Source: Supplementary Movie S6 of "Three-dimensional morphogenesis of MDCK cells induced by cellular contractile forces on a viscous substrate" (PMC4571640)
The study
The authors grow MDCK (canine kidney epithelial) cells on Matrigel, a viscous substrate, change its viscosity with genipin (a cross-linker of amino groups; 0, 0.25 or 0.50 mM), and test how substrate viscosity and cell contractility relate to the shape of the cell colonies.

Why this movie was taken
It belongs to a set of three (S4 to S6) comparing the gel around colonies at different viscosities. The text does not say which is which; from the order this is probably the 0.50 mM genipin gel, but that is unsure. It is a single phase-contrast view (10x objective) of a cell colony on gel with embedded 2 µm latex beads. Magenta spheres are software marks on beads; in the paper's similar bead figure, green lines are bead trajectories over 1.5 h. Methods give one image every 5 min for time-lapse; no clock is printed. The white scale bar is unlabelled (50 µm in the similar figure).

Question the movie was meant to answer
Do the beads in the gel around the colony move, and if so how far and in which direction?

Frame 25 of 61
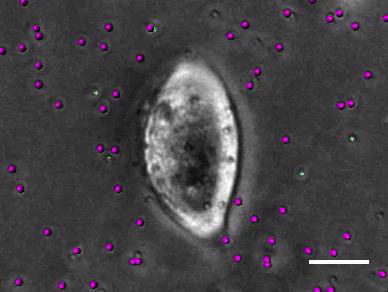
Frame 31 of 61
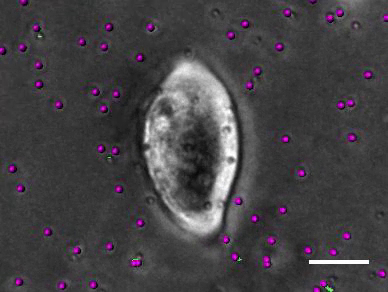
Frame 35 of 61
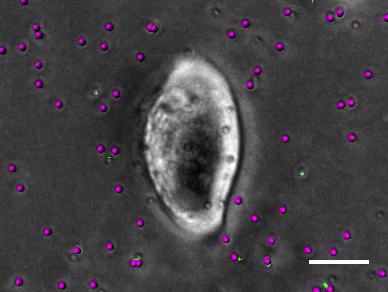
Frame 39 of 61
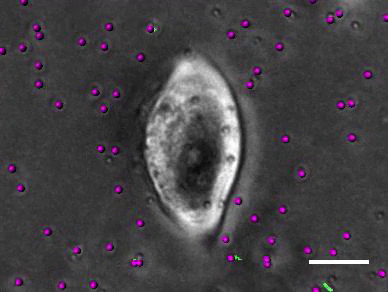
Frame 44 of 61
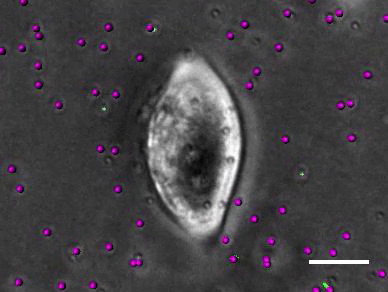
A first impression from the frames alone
One bead shuttles reversibly with the lower right flank, starting late, as if on a slack tether. Seen: the bead stays put while the flank and tip first withdraw (about frames 5-20). It then creeps smoothly by about 7 µm, mostly sideways toward the side the flank withdraws to (frames 23-39), and returns most of the way as the flank re-extends (frames 40-52). A nearer bead stays within about a micrometre. Inference: a delayed start followed by a coupled return is what a slack link that later pulls taut would give, such as a thin process, a retraction fibre or a matrix strand lying along the faint extension. Flow of the bulk gel should move the nearer bead more. If so, the colony transmits force over more than 10 µm along a discrete line through a gel that is otherwise still. A loosely held bead in a local defect remains possible.

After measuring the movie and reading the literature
One gel bead follows a cell colony's edge
Beside one kidney-cell colony on gel, a single bead (1 of 57 tracked) was drawn about 7 µm sideways and most of the way back while the lower right edge of the colony withdrew and returned once; a local pull by the cells is the likeliest cause, but neither that nor a hidden tether was tested.

No test of cause could be run: there is one bead, one cycle, and no z-stack, stain, drug or cut. What follows separates what is seen from what is inferred.

Seen. The gel beads beside this colony hardly move: the median largest displacement is about one pixel, under 1 µm, and only 1 of 57 tracks exceeds 4 px. That bead, below and to the right of the colony, stays within about 1.5 px until frame 23, is drawn about 7 µm to the left by frame 40, and regains about three quarters by frame 59. Steps are small, the site it left is empty in the raw pixels, and drift is small. A bead nearer the colony moves less than 1 µm. The first reader described the event correctly, except that the bead is 25-29 µm from the bright margin.

The slack link was inferred mainly from the late start. At two of three thresholds, the distance from the bead's resting place to the nearest margin barely changed in the first withdrawal, rose by about 5-7 px later, peaked at frames 37-42, and fell again. The excursion follows it after frame 22 (r 0.84, 0.84, 0.69; surrogate p 0.03-0.05). So the late start may be simple geometry. This is borderline evidence from a single slow cycle. At the highest threshold it fails over the whole movie (r 0.13, p 0.25), and distances from other lower-right sites fit as well or better. I claim only that the bead moved with the lower right margin, not with one exact stretch.

Inferred. Local cell traction on a compliant patch is likeliest, about 60%. Why this bead and not its nearer neighbour is unexplained. A fine process or strand would do it; none is visible, but 10x phase contrast could miss one, and the paper's stain at 0.50 mM genipin shows laminin strands between colonies. The looped, largely sideways path does not suit a simple straight tether. A loosely held bead is also possible.

No other movie repeats it: 0 of 4. Six flagged tracks were inspected; one was my tracker hopping between still beads and the rest lay among crowded or streaming beads.

The paper reports bead displacement by contractility and less at higher viscosity, not this event; its Supplementary Figure 1 was unavailable. The nearest opened work, on endothelial sprouts, already couples bead displacement to protrusion and retraction.

Verdict: a real single event, of a known kind, with a discrete tether at under one in five. Interest is low without 3D imaging or repeats.

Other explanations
1. Slack discrete tether (process, retraction fibre or matrix strand), about 22%. For: 1 bead moves 7 µm while a nearer one moves about 1 µm; bead-to-margin distance varies less than for a bead held still in frames 20-61 (sd 1.8-2.1 against 2.4-2.7 px); the bead did not follow the first flank withdrawal. Against: no strand seen in brightened crops; late start does not need slack; at the highest threshold the distance range is larger for the real bead than for a still one (11.7 against 10.5 px); displacement is largely sideways (inward 5.2 of about 8 px). At 10x phase contrast an invisible fibre cannot be excluded.
2. Loosely held bead in a gel defect or on the surface, moved by liquid or a lamella, about 15%. For: a lone outlier; isolated fast outliers also appear in the paper's Y-27632 box plot. Against: smooth motion out and back with the margin. Bead depth is untested.
3. Tracking-mark or optical artefact, about 3%. Against: small steps and an empty original site; a refraction shift of 7 µm with near-still neighbours is unlikely (inference).
4. Stage drift: excluded, at most about 0.6 px.

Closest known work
Nearest: PMC6946139 (passages opened): in angiogenic sprouts, matrix displacement correlates with protrusion growth and retraction, and beads move away as a protrusion extends before the main retraction. Same: local bead displacement coupled to edge dynamics. Differs: endothelial sprouts in 3D, whole-field imaging.
- PMC4571640 (opened; the source): contractility-dependent bead movement toward MDCK colonies on Matrigel; no isolated reversible bead described.
- PMC10605924 (passages opened): long contractile protrusions of cancer spheroids pull collagen inward and extend and retract at about 25 µm/h. Differs: cancer cells, fibrillar collagen, sustained pull.
- PMC7612859 (abstract and introduction passages opened): Matrigel is predominantly linear over a wide range of strains, which fits recovery; not genipin-treated gel.
- PMC3972096 (passages opened): breast cells align collagen fibres, impaired by Matrigel.
Left as new: only that one bead of 57 beside one MDCK colony, probably on 0.50 mM genipin gel, made one 7 µm excursion and mostly returned.

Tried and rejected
- Drift and mark-jump explanations: rejected.
- "Bead follows the stretch of margin facing it": narrowed to the lower right margin after other sites did as well or better.
- Tip trace in a check failed in frames 1-4 and is not used; a check masks are used. Those early masks also lose the colony interior in some frames, which affects area but not the outer tip.
- Lag: bead 2-3 frames behind most flank rows in position (r 0.75-0.88), 1 frame in velocity, none stable against margin distance. Row 230 over the whole movie is only 0.34, and row 235 early is -0.10.
- Circular shifts over the whole trace of the flank rows were weak (0.18-0.35 of shifts as good, except row 235, 0.00). For late margin distance none was as good, but one slow cycle limits any such test.
- Neighbour coupling is not specific: distant beads also correlate with the mobile bead (r up to 0.98 at 86 px), so slow shared shifts or trends cannot be separated from it. I no longer use it as support.
- A coherent inward pulse of the gel: not supported. Inward medians beyond the nearest two beads are 0.0-0.4 px, and one other bead shifts 1.45 px in the noise control.

